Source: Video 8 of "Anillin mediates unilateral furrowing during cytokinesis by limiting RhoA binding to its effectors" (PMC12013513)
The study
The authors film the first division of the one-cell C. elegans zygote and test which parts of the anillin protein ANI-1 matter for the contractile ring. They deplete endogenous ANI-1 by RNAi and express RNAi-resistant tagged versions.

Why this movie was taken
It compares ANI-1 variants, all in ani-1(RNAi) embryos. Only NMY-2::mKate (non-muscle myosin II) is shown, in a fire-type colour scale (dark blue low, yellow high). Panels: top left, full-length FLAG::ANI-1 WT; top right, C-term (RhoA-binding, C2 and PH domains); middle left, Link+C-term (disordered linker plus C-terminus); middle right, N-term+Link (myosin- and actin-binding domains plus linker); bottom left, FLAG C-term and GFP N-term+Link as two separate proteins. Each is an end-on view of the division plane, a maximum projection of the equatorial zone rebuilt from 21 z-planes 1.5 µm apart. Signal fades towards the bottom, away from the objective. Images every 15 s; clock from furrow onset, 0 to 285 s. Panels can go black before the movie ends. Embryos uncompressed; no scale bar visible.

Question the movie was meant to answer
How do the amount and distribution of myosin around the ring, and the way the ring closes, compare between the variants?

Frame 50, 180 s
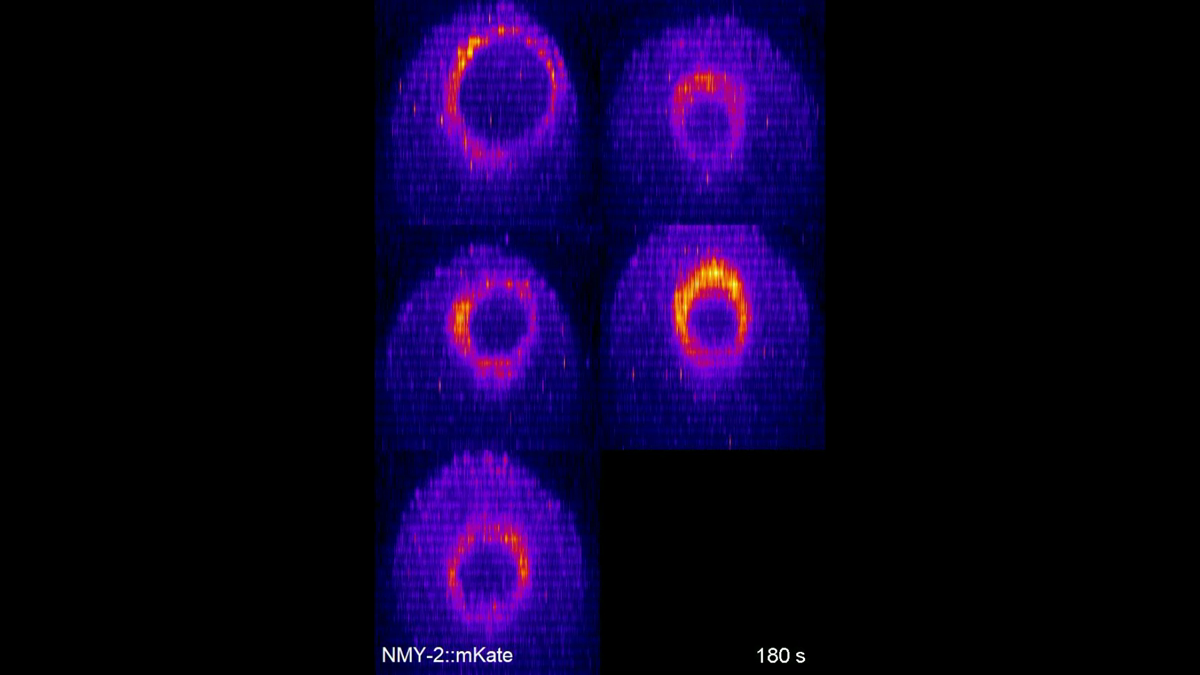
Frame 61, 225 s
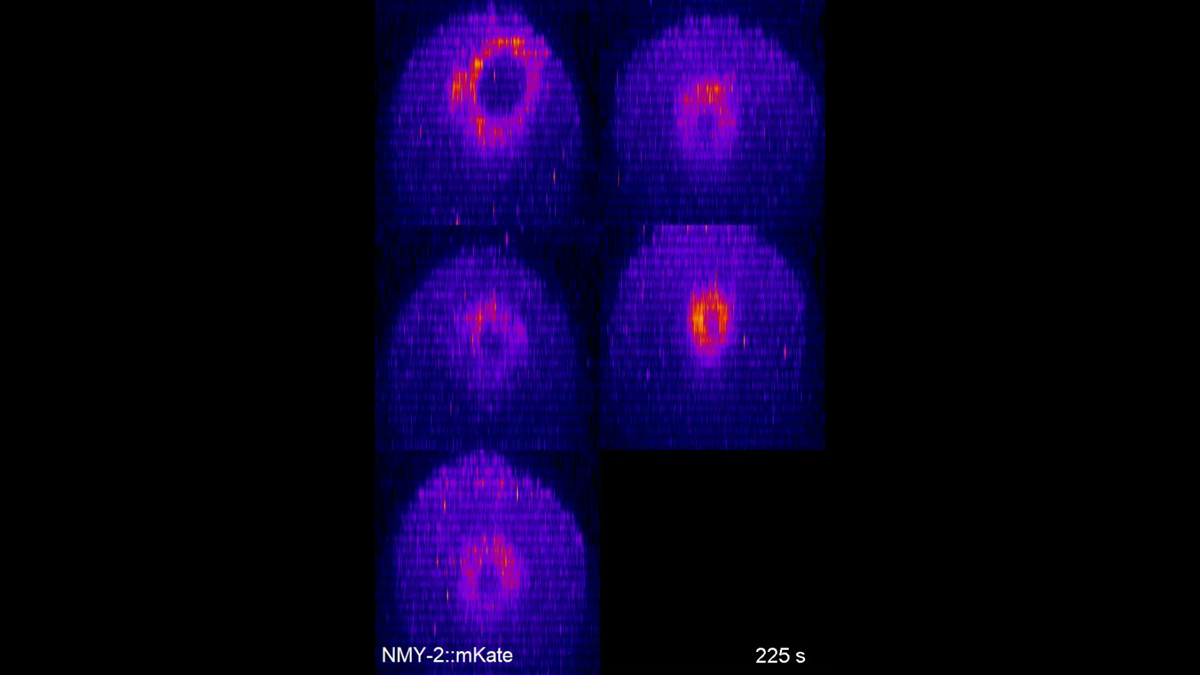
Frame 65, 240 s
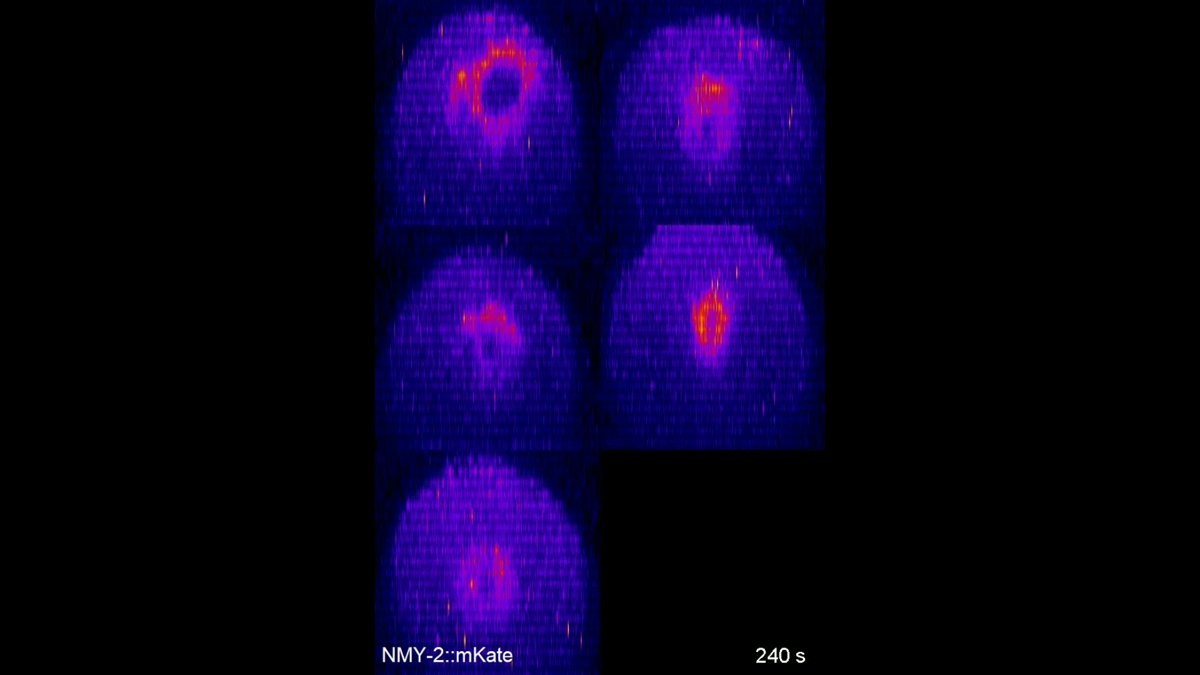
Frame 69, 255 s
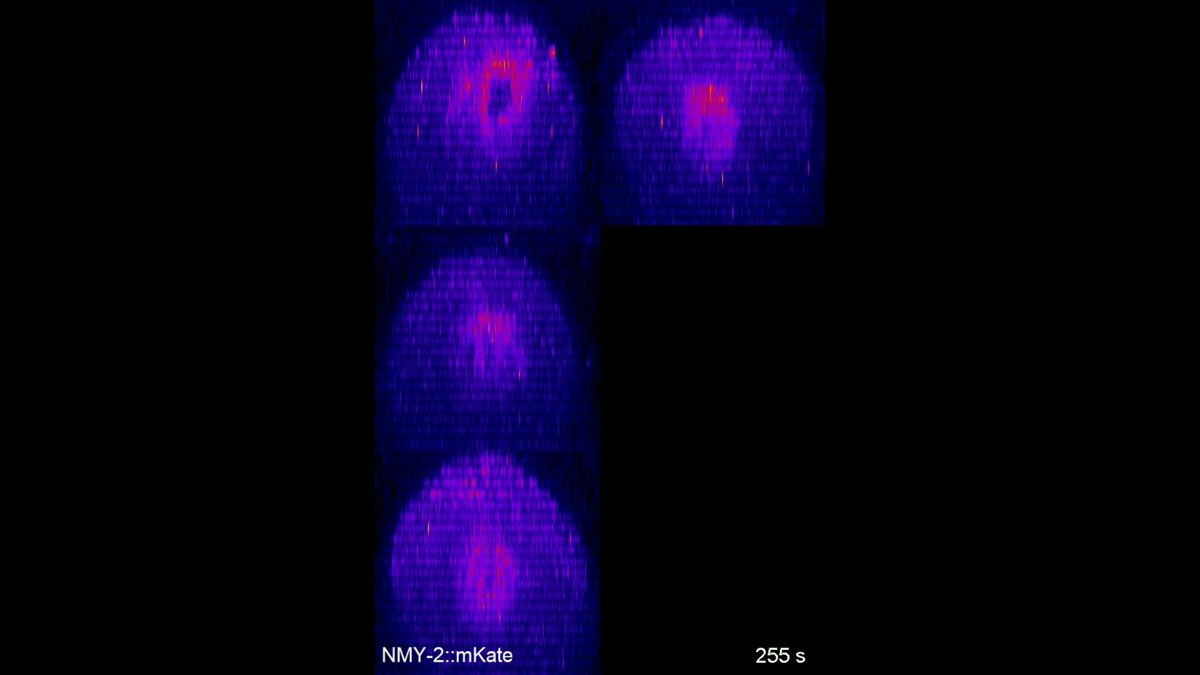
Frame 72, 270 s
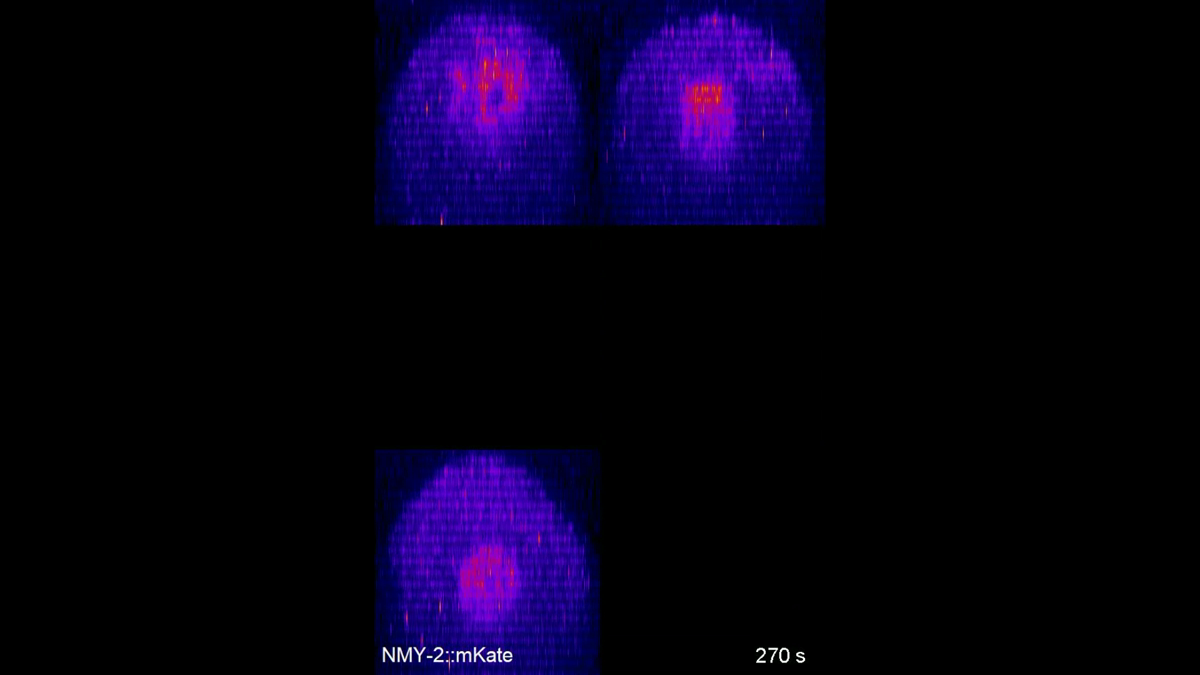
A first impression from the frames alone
In WT the densest ring sector seems to become the patch left behind outside the leading edge. Seen: the WT flank that is brightest and most advanced about 165-195 s later shows a patch outside the leading edge (from 210-225 s), while the opening moves away from it and the ring briefly becomes a tilted oval at 210 s. In Link+C-term the densest flank likewise breaks down between 195 and 225 s. Inference: the leading sector may over-compact and then shed or fold material onto the furrow membrane, which would weaken its pull and let the other side lead. That would give a mechanism for the known switch in leading side. Depth projection means the patch could instead be myosin at another axial position.

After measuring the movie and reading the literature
Myosin patch left behind the leading furrow flank
As some dividing worm eggs' contractile rings close off-centre, a small patch of myosin stays near where the bright leading side stood 30-60 seconds earlier (2 of 3 such embryos); the opposite side had begun to speed up before the patch separated in the one embryo where this could be timed, so nothing here shows that the patch causes the change of leading side.

During the first division of the worm zygote the contractile ring closes off-centre. The first reader saw that in the full-length anillin embryo the brightest, leading flank seemed to turn into a patch left outside the ring, and proposed that this loss lets the other side take over. The needed tests, marking flank myosin, a membrane label and true 3D in many embryos, cannot be run here, and the order of events is not settled.

The patch itself is real. In that embryo the left rim moves inwards until 210 s, and by 225 s its single peak has split: the rim goes on, and an outer peak stays about 2 µm behind, in three adjacent planes, with no equal on the mirrored side. It lies where the rim stood at about 180-195 s. It is not perfectly still: it drifts within 82-92 px, once by more than the rim. The tilted oval is not brief: the opening elongates from 165 s on, mainly along the optical axis, as in a symmetric variant. In Link+C-term the dense flank broadens and fades after 180 s without a separate patch. The untreated control of Video 5 has a similar patch where its rim was at 195 s. That makes 2 of 3 off-centre embryos. The symmetric embryos show no clear patch near the rim, but the detector also fires in some of them, notably far from the rim in the anillin-depleted one.

The proposed consequence is not supported, though not excluded. Against it, in the full-length embryo the opposite side accelerates at 165-180 s, 30-45 s before separation; in Link+C-term the leading side stalls while brightest; in the Video 5 control earlier trailing material did not end the lead. For it, in both embryos with a patch the opposite side clearly overtakes only around or after separation. Sampling is 15 s and edge error about 2 px.

The best reading, an inference, is that some flank myosin is left on new furrow membrane as the ring sweeps past. Axially displaced or newly drawn-in myosin remains possible because the view is a projection.

The paper prints stills that seem to be this embryo, smear included, in Fig. 6B without comment, and the late fall in eccentricity in Fig. 8A. The change of ingressing side was described in 2018, off-centre closure has a flow-based account, and shedding of anillin-septin membrane lacking actomyosin is known in flies. What is left as new is a small, patchily repeated detail. I found no printed account of it in the passages read and searches made.

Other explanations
1. First reader's mechanism: leading flank over-compacts, sheds, loses pull, other side leads. About 12%. For: patch sits near the former flank; WT left rim slows to 3 px at 225-240 s; in 2 of 2 patch embryos the clear overtaking follows separation. Against: WT right side accelerates first; Link+C-term stalls at peak density without a patch; earlier trailing material in v5 control did not end the lead. Not excluded.

2. Axial displacement or fold: the patch is myosin on one furrow wall. About 20%. For: maximum projection collapses both walls. Against: nothing measured here separates it; it overlaps with the favoured reading.

3. Fresh recruitment, or cortical foci drawn in behind the ring by stronger leading-side flow. About 15%. For: stronger leading-side flow in the paper's text; trailing foci in v5 control from 135 s; the v5 tail peaks move inwards (236 to 258-295 to 312) and the WT patch drifts 5 px in one step. Against: the WT patch appears by splitting from the rim.

4. Noise, repeated frame, saturation or LUT artefact. About 1%. Against: adjacent planes, consecutive real time points, no mirror counterpart.

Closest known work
Nearest: PMC6063732 (Khaliullin 2018, passages opened): end-on C. elegans rings; the furrow ingresses from the top, then changes direction to ingress from the bottom in the second half, cortical flow following; constriction is coupled to component loss and pulls cortex behind the ring. Same: change of side, disassembly, end-on view. Left as new: only the discrete patch near the former leading flank, in 2 embryos.

PMC10709429 (Hsu 2023, passages opened): asymmetric closure from inhibited ring-directed flow at the lagging edge; act-2 rings oscillate. Same: ring position in this cell. Differs: flow-based, no shedding in the passages read.

PMC7575755 (Carim 2020, passages opened): anillin-septin membrane is sorted from and shed by the fly ring, proposed to dissipate tension. Same: removal from the closing ring. Differs: shed material lacks actomyosin; Drosophila S2 cells.

PMC3909275 (Renshaw 2014, not opened, abstract in search only): anillin-septin tubules extruded from the intercellular bridge; later stage.

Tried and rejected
The automatic inner-edge fit failed on the split panel (locked to the cell border), and ellipse fits before 135 s are distorted by the dim bottom; neither is used. A check crashed and was redone as a check. The satellite score of a check counted the curved top of the ring as satellites in every panel, symmetric ones included; discarded, only its Link+C-term flank lines are used. The per-plane detector also fires in negative panels: 1 of 5 planes in C-term and N-term+Link; 2 of 5 in split (150 s, 225 s); in v5 ani-1(RNAi) 4 of 5 on the right at 165 s (24.7 µm), and 2 of 5 at 210 and 2 of 5 at 240 s with 22.9-24.0 µm peaks at 225-240 s, 6-8 µm outside the rim. My filter (near the former rim, adjacent planes, consecutive times) was set after seeing the data, so the negative panels are a weak control. An oblique band in v5 control missed most of the tail, so per-plane peaks were used. Flank-to-patch intensity conservation was not tried because a maximum projection does not conserve signal.

